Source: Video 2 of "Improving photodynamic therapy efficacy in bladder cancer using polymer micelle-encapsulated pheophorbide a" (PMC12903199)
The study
The authors test photodynamic therapy with the photosensitizer pheophorbide a, free or encapsulated in polymer micelles, on two human bladder cancer cell lines, T24 (from a grade 3 carcinoma) and SW780 (from a grade 1 carcinoma), in monolayers, spheroids and engineered tissue.

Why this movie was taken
It belongs to the scratch-wound assays of untreated monolayers. From the order in the text this is probably SW780, with T24 in the other movie, but no label confirms the line. Cells were serum-starved overnight to limit proliferation, then a standardized scratch (nominally 750 µm wide) was made and detached cells were washed off. Phase contrast in an IncuCyte S3, 10x, no fluorescent marker; single panel. Images were taken every hour for 24 h; the printed clock runs from 0d 0h 0m to 1d 0h 0m. Scale bar 600 µm. The two red lines are not explained; they lie in the same place in the first and last frames and appear to mark the initial scratch edges.

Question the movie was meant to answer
How do untreated cells of this line behave around and within the scratch over 24 h?

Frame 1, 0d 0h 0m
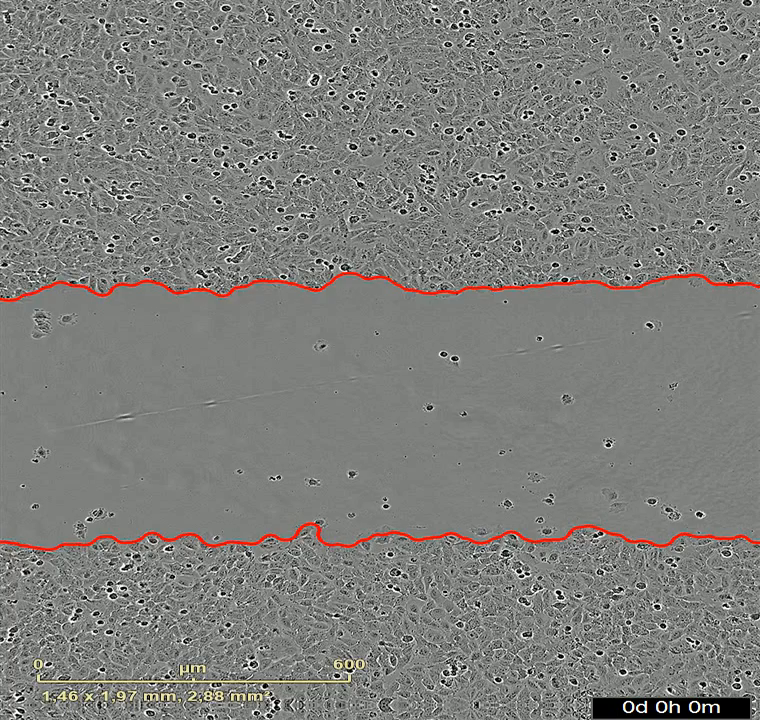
This is a sheet of human bladder carcinoma cells, probably SW780, cut to create two free edges facing a bare strip. Urothelial cells hold on to neighbours through cell-cell junctions and to the substrate through integrins. In other epithelia, losing neighbours on one side lets edge cells activate Rac, polymerize actin into lamellipodia and crawl into the space, pulling on followers through their junctions. Whether this line advances as a cohesive front or as scattered single cells is what the assay probes. Overnight serum starvation should limit the contribution of division, though it does not abolish it and may also dampen motility.

At time zero the sheet is nearly confluent on both sides, with flattened, polygonal to short spindle-shaped cells packed up to the marked edges. The edge cells show no broad lamellipodia, so migration has not visibly begun. Many rounded, phase-bright cells sit on or in the sheet; they could be mitotic, dying or loosely attached, and one frame cannot separate these. The gap averages about 690 µm (640-750 µm) if height is scaled by the printed field size, because the image is squeezed along the crossing direction; this is close to the nominal 750 µm. It is almost empty. A few single cells and small clusters remain there, some partly spread, probably survivors of the scratch that could migrate independently of the fronts.

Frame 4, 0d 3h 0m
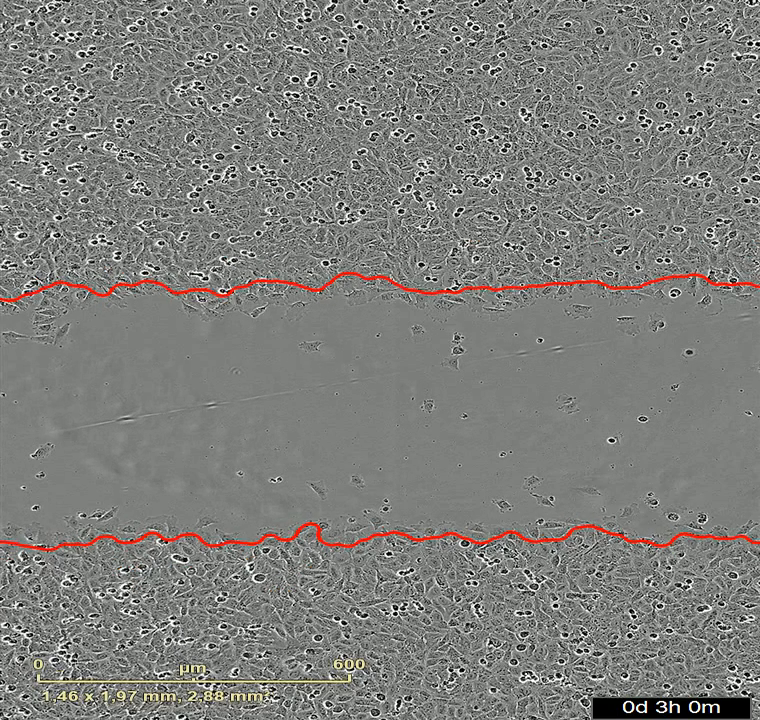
Both cut edges have begun to migrate, with no long delay. Thin, flattened processes reach past the marked edges by 1 h, and by 3 h whole cell bodies lie beyond them, roughly 50-80 µm into the gap on the upper side and 35-70 µm on the lower. That is about 15-25 µm/h. The timing fits lamellipodia gripping the substrate through new integrin adhesions, probably driven by Rac and actin polymerization, and is too quick for division to be the main cause.

The front is loose: most leading cells still touch the sheet, but a few protrude or sit apart with bare substrate around them, suggesting weak junctional hold. The survivors in the gap have also spread into polygonal or spindle shapes, and the small cluster near the upper edge has fanned out and now nearly meets the front. Not every cell in the gap is a survivor: two round cells lie at 3 h in mid-gap where none lay at 2 h, so floating cells have probably settled there.

About half of the rounded cells on the upper sheet have a rounded cell at the same spot an hour later, and about a sixth do through 3 h. That is long for a normal mitosis, so part of this population is probably loosely attached or stalled. The rest could have drifted, respread or finished dividing.

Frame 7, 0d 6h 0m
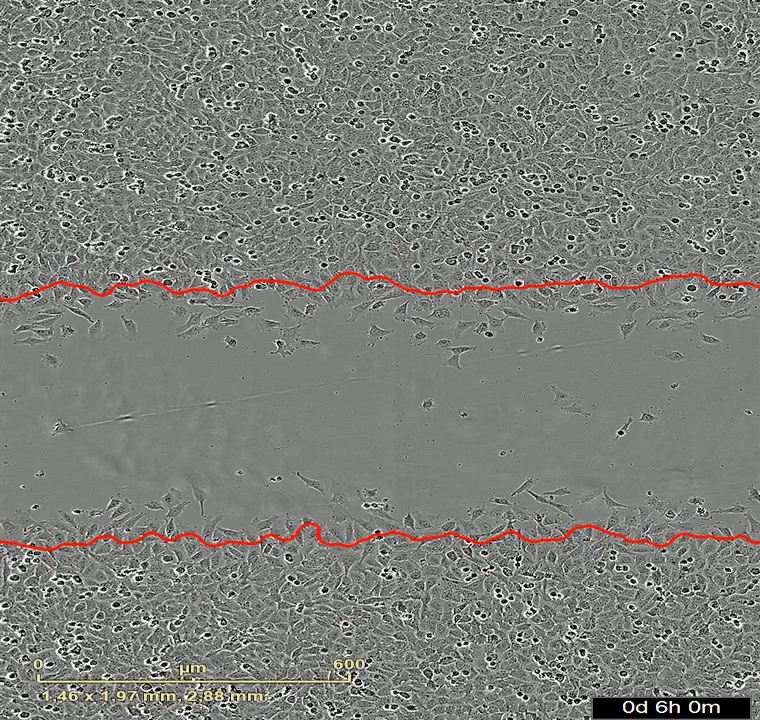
The edge cells are now leaving the sheet as individuals, so this looks more like scattering than the advance of a sealed epithelial front. Leading cells lie about 85-170 µm past both marked edges, many spindle-shaped with bare substrate between them, while the dense sheet behind has moved much less.

Gap survivors also crawl without sheet contact. One, already beside the small cluster near the upper edge at the start, stretches at 4-5 h, then is short and alone at 6 h, about 65 µm further on. This fits a crawling cycle of Rac-driven protrusion followed by myosin contraction and rear release. Another travels about 80 µm in 3 h, others barely move, and the two round cells that had settled in mid-gap have spread.

Division probably starts now. Beyond the upper edge, a spread cell at 4 h gives way almost in place to two bright, touching bodies at 5 h. Near the lower edge a two-lobed round cell at 5 h is a pair at 6 h. Starvation has therefore not stopped every cell, though hourly images allow chance contact.

Such scattering weakens my "probably SW780": in other work E-cadherin was detected in SW780 but not T24 (PMC4107965). The same study describes fibroblast-like shapes in both, so shape alone cannot identify the line.

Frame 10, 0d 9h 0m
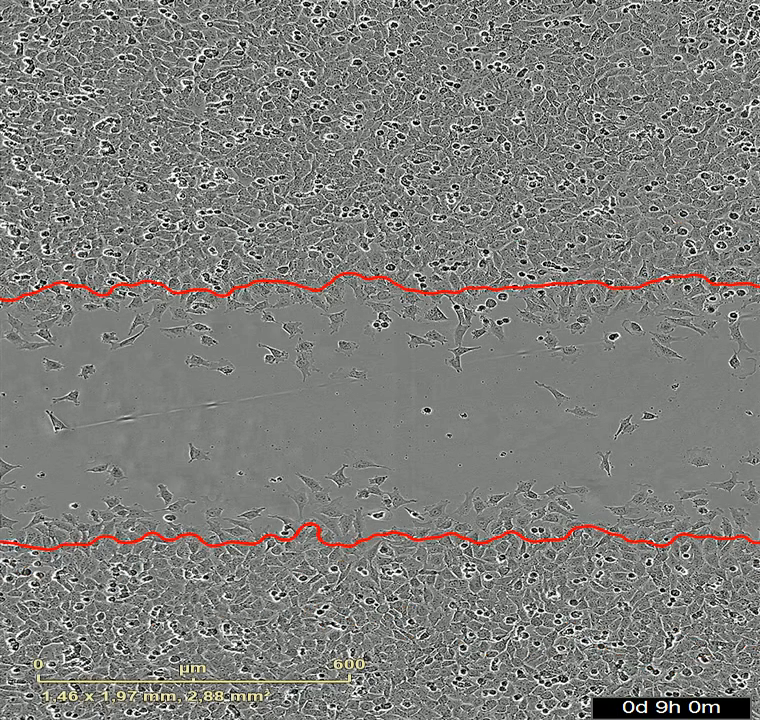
The edge cells keep dispersing, and the wound is being invaded by individual cells from a loose front. The foremost cells now sit about 250-300 µm past the upper edge and 185-250 µm past the lower. One lower-side cell advanced about 110 µm in 3 h, or 35 µm/h, while some cells near the upper front barely moved, so speed varies greatly between neighbours. The first 50 µm beyond each edge is almost covered and the next 50 µm about two-thirds covered, with bare patches, while the sheet stays nearly confluent.

Most survivors in mid-gap have changed shape more than position, despite having free space all around. This suggests that crowding behind the edge gives cells their outward bias, probably through contact inhibition of locomotion: in neural crest cells, Rac activity is low at the contact and high at the free edge (PMC4552721). Isolated cells lack that cue.

One survivor, spread at 6 h, rounds up by 8 h and is still round at 9 h. Mitosis, detachment or death could explain it. Near the upper front the case for division is stronger: a single round cell at 8 h is two touching bodies almost in place at 9 h, as cytokinesis would give. Other rounded cells there stay ambiguous.

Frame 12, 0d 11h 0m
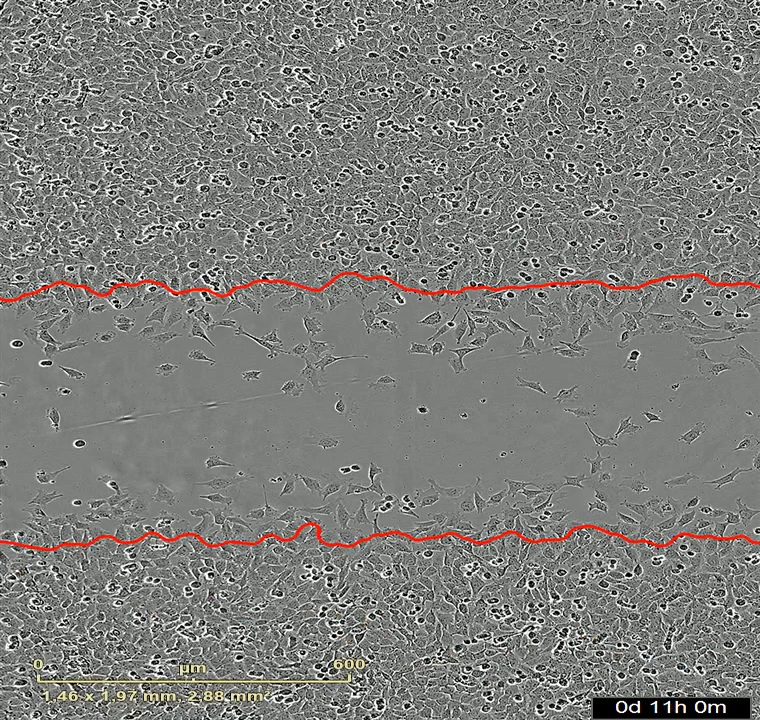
The two loose fronts are converging as single cells from both sides continue to crawl, with some division now probably adding to them. Leading lower-side cells sit about 250-280 µm past their edge. Two advanced about 65-70 µm in 2 h, roughly 33 µm/h, and at one place opposing scouts are only about 100 µm apart. A nearby survivor hardly moved, so motility remains a property of the individual cell. Cells now cover about a tenth of the middle third of the gap, nearly twice as much as at 9 h. The dense sheet remains nearly confluent behind the edges, showing no collective pull.

Near the lower front, a spread cell at 9 h is apparently replaced by two abutting rounded cells at 10 h; near the upper front, a rounded cell becomes two-lobed by 11 h. Both suggest cytokinesis, incompletely suppressed by starvation, though hourly images cannot exclude chance contact. By contrast, the mid-gap survivor already round at 9 h stays single and round, making a normal mitosis, typically about an hour, less likely than arrest, loss of adhesion or death.

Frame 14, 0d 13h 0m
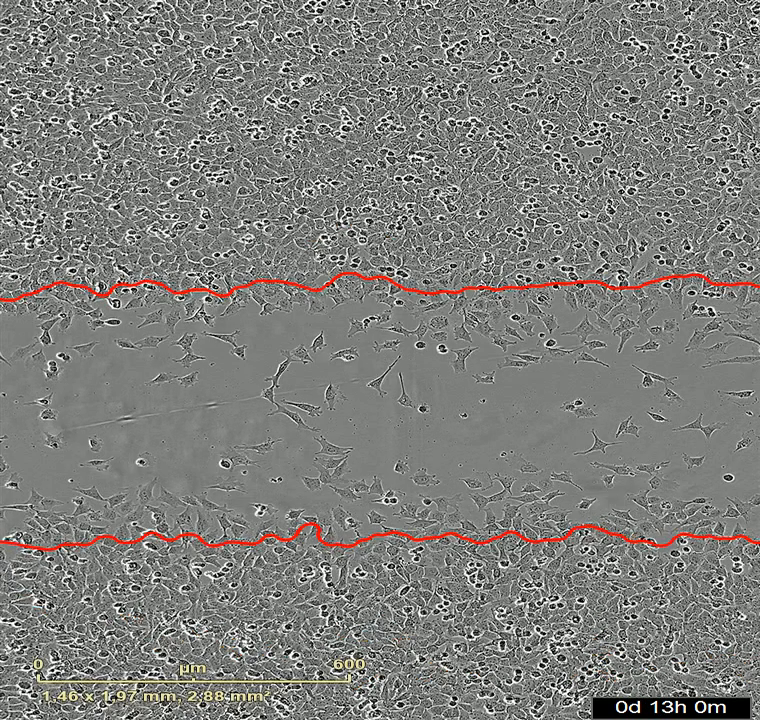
Cells from the two loose fronts have nearly met in one place: by 13 h a broken chain of spindle-shaped cells almost spans the gap, while wide bare areas remain elsewhere. This first link is built by individual crawlers, not a sealed sheet.

Protrusion and net advance are only loosely coupled. A cell at the upper front, or more likely two in contact, stretches to about 165 µm at 12 h with a forked tip. By 13 h only shorter cells lie at its former rear, and an elongated cell of the new chain lies about 30 µm from where the tip was. Either the tip withdrew, or its cell let go behind under myosin tension and crept on into the chain. Some cells in mid-gap now extend arms in several directions, suggesting competing protrusions without a stable front.

A scout that had crawled in from the lower side appears as a bright pair at 12 h, and two separate spread cells lie there at 13 h, probably another division. A migrating front cell can thus stop, divide and resume spreading within about 2 h.

The long-rounded survivor is still in place, now small with short spikes. After five or more hours it has neither divided nor broken up, so arrest or poor adhesion fits better than mitosis.

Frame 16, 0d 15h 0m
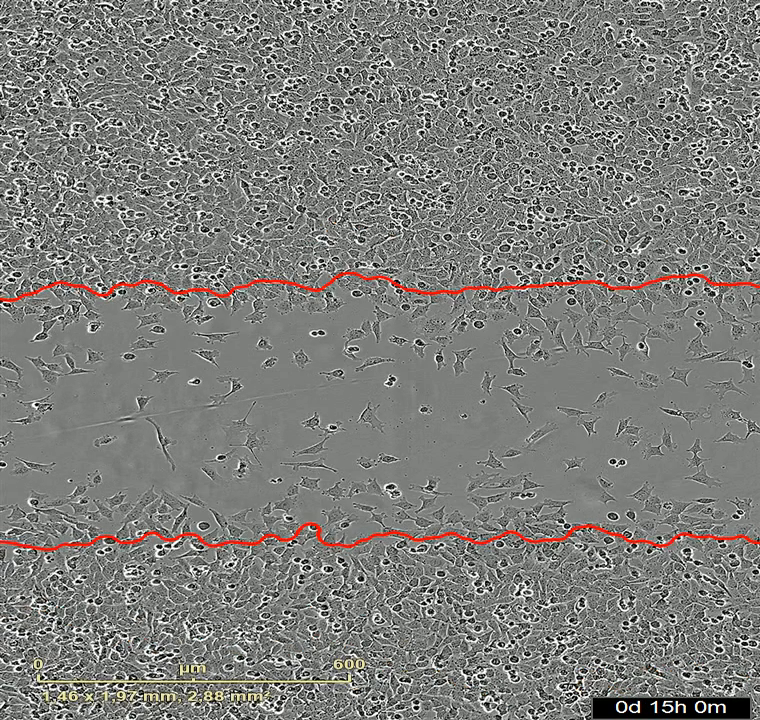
The first crossing has come apart, so the cells are filling the gap by dispersal and do not hold the contacts they make. At 14 h, a cell, or possibly two in contact, in the former chain stretches a long, thin process of about 100 µm back toward the upper edge and a fork into the gap. By 15 h only separate cells remain there. Weak junctions, or repolarization away from contact, could explain this. The 13 h "first link" was therefore transient. Opposing fronts are now hard to tell apart in mid-gap, where cover has risen from about 16% to 22% of the middle third in 2 h. Yet the nearly closed margin is still only about 50-100 µm deep, much as at 9 h.

Division is probably adding more cells to the gap. Near the upper front, a narrow, bright-edged cell at 14 h is apparently replaced by a compact pair at 15 h; toward the lower front, a partly rounded cell likewise becomes a pair. Both fit mitotic rounding and cytokinesis, which favours continued cycling despite starvation, although hourly images leave these identities uncertain.

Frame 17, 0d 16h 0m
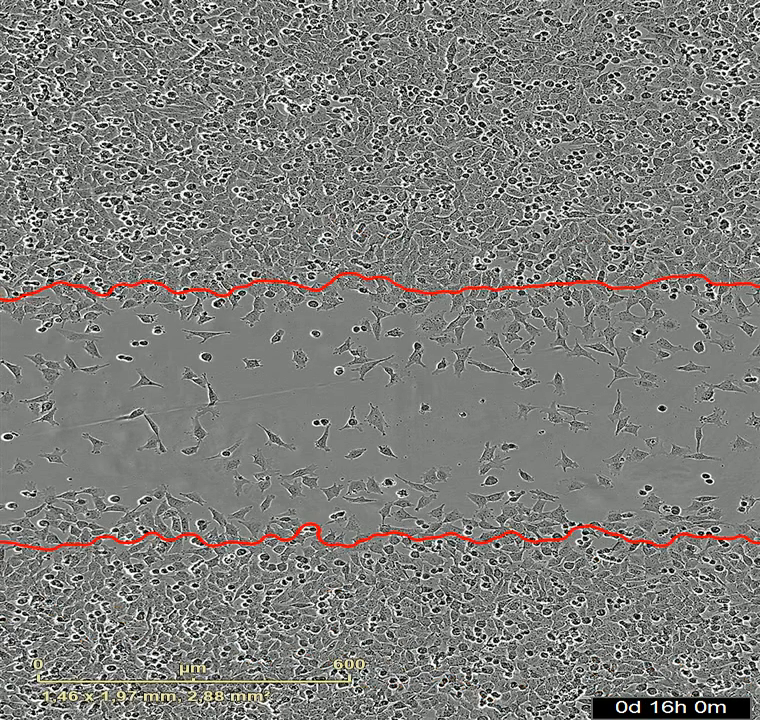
Several cells just past the upper edge are probably dividing, so over this hour proliferation changes the gap more clearly than advance of the front. One triangular, spread cell rounds up almost in place, fitting entry into mitosis, when cells dismantle most adhesions and stiffen their cortex. Closer to the edge, another spread cell gives way to two small touching bodies, and a rounded cell beside it also becomes two-lobed, both consistent with cytokinesis. Each of these cells shifts less than about 15 µm, making chance encounters less likely, and crawling cells would normally pause their migration while rounded.

Not every doublet has that meaning: a bright pair at 15 h near the upper front is a single round body at 16 h. If that is the pair I called a division, the call is now less secure; overlap, detachment or failed cytokinesis could explain it.

The fronts remain loose, with little net advance and wide bare patches, so whatever cells division adds have not yet closed the wound.

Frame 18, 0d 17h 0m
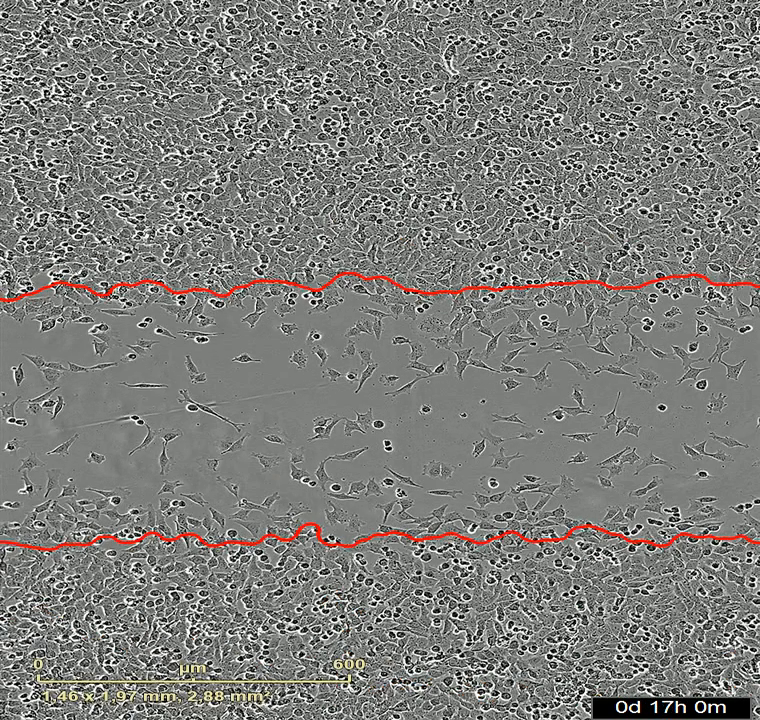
Some cells that were rounded or paired an hour ago are now probably flattening again, so division and crawling alternate in the same population. Near the upper front, a compact pair at 16 h appears to have given way to one still-round cell beside a spread one. This fits daughters rebuilding integrin adhesions at different rates after cytokinesis. A bright pair in mid-gap likewise seems to be replaced by spread cells. The triangular cell that rounded up at 16 h has probably gone on to divide, since a doublet now lies about 50 µm from that spot, against a long spindle. Nearer the lower front, a spread cell may have become a new round doublet, but hourly sampling makes these identities provisional.

A three-armed cell below the upper front becomes an approximately 85 µm spindle almost in place, suggesting that competing protrusions have resolved into one axis, without much travel yet. A ruffled neighbour stays put.

A small bare patch has opened just behind the upper edge, where cells lay at 16 h. Departure or retraction of a few cells could explain it, and neighbours have not yet sealed it, which fits weak cohesion. The fronts barely advance and mid-gap remains open.

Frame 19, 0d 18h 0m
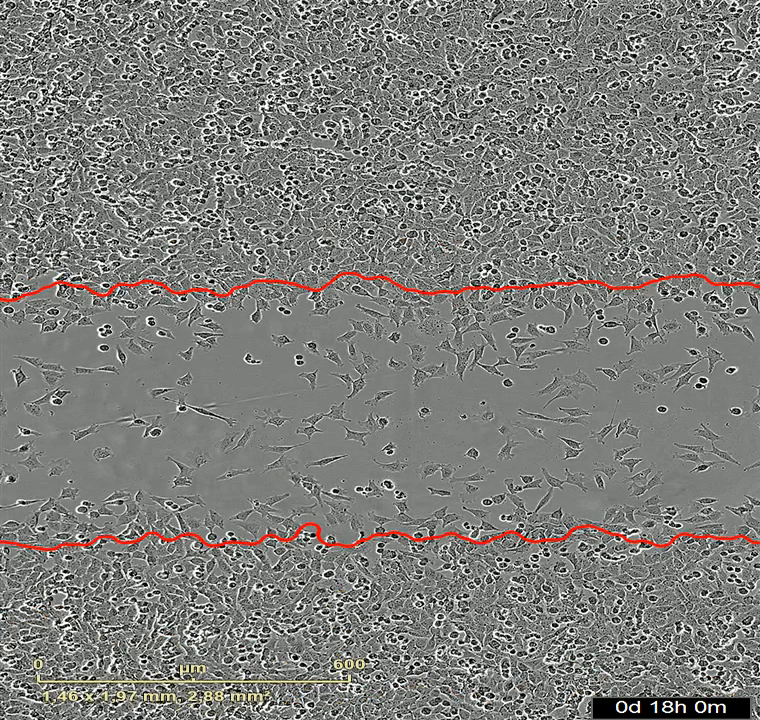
Division and respreading again change the gap more than front advance does. Just below the upper front, a ruffled, spread cell at 17 h is replaced almost in place by two bright, touching bodies, fitting mitotic rounding and cytokinesis within the hour. Nearby, a few partly rounded cells become a tight four-body cluster. Two neighbouring divisions could produce it, but so could clumping of weakly attached cells. Another pair stays rounded, whereas a doublet beside a long spindle gives way to spread cells, so readhesion probably varies in speed.

The 85 µm spindle is no longer evident. If a shorter cell about 30 µm away is the same one, its rear has retracted, turning elongation into modest travel, as expected when myosin contraction follows protrusion.

The bare patch behind the upper edge persists, further evidence of weak cohesion. On the sheet behind it, bright rounded cells look more clumped, perhaps from loose cells gathering; single images cannot distinguish this from extra division or cell loss.

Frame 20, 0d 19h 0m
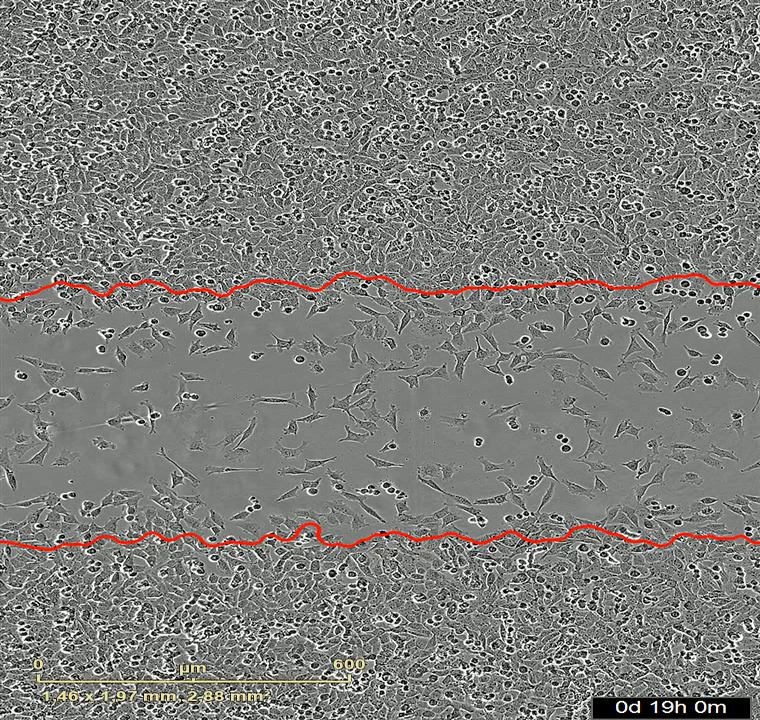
Division probably continues to supply cells while the loose fronts hardly advance. Below the upper front, a spread, star-shaped cell rounds up in place within the hour, the clearest sign of mitotic entry here. Close to that edge, a teardrop-shaped cell attached to the front gives way to two bright bodies about 20 µm away, fitting rounding plus cytokinesis, though hourly identity is uncertain. A nearby round doublet seems to respread, as daughters rebuilding integrin adhesions would.

Another doublet becomes one round body, so some pairs are only loose or overlapping cells. The row of rounded bodies near the lower front is equally ambiguous.

On the sheet, the bright clumps seen at 18 h have rearranged and look sparser, with more flattened cells visible between them. That favours weakly attached cells shifting over extra division, although focus may contribute. The bare patch behind the upper edge persists and the mid-gap remains open, so added cells are still not forming a cohesive layer.

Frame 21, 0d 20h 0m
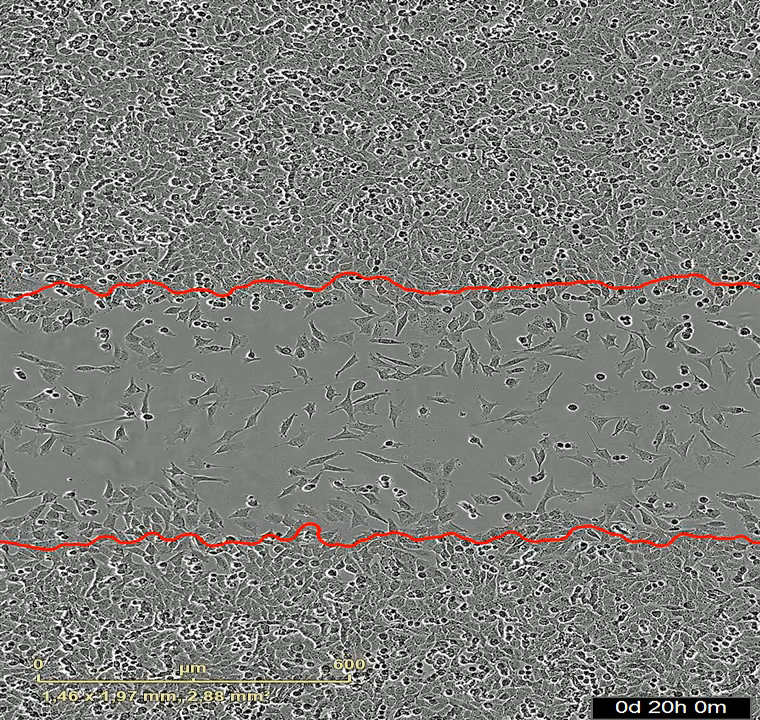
Cells in the gap continue to alternate between rounding, probable division and respreading, with little net advance of either front. Just below the upper edge, a single round cell at 19 h is replaced about 20 µm away by two touching round bodies, fitting cytokinesis, although a chance meeting is possible. Farther along that front, a spread cell rounds up almost in place, probably entering mitosis. Meanwhile a round cell lying against a neighbour becomes a tapered one, and part of the row near the lower front now looks flattened, as cells rebuilding integrin adhesions would. One isolated round cell and a compact cluster stay rounded, so recovery is not universal.

A long spindle in the gap now has two bodies joined by a thin waist, either two end-to-end cells pulling apart or one stretched cell.

The bare patch behind the upper edge looks partly covered, though local image noise makes this uncertain; if real, the sheet can refill small defects slowly. Loose rounded cells on the sheet rearrange again, while mid-gap stays patchy.

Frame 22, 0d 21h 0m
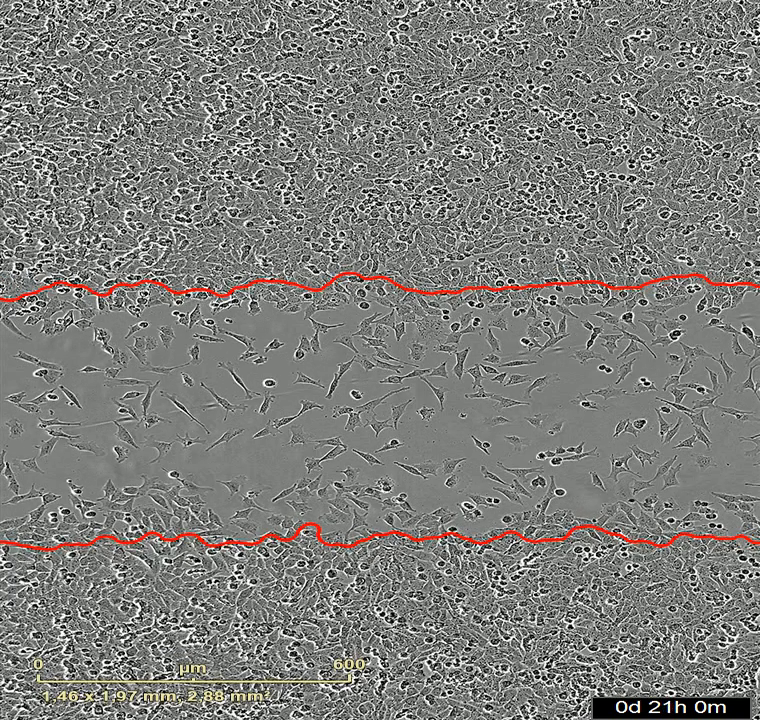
Cells in the gap keep cycling between rounding, probable division and reattachment, so the wound gains and redistributes cells without sealing. Cells now cover about 39% of the middle third, up from 34% an hour ago, so the gap is filling even though its margins hardly advance. Below the upper front, a star-shaped cell rounds up within about 15 µm of its position, fitting mitotic entry. It was the upper body of the waisted spindle seen at 20 h, so that object was probably two cells joined end to end. Elsewhere in that half of the gap, a single round cell gives way to a tight pair about 20 µm away, fitting cytokinesis.

Recovery runs alongside: closer to the edge, a teardrop-shaped cell flattens almost in place, and a round cell beneath an irregular neighbour becomes tapered, as rebuilt integrin adhesions would allow. One isolated round cell instead seems to move about 35 µm to rest against a spread neighbour while staying round, which suggests loose attachment or drift more than mitosis.

Crawlers also remain polarized; a new spindle about 110 µm long lies below the upper front. Beyond the lower edge, the denser margin now locally reaches about 140 µm, but mid-gap remains open.

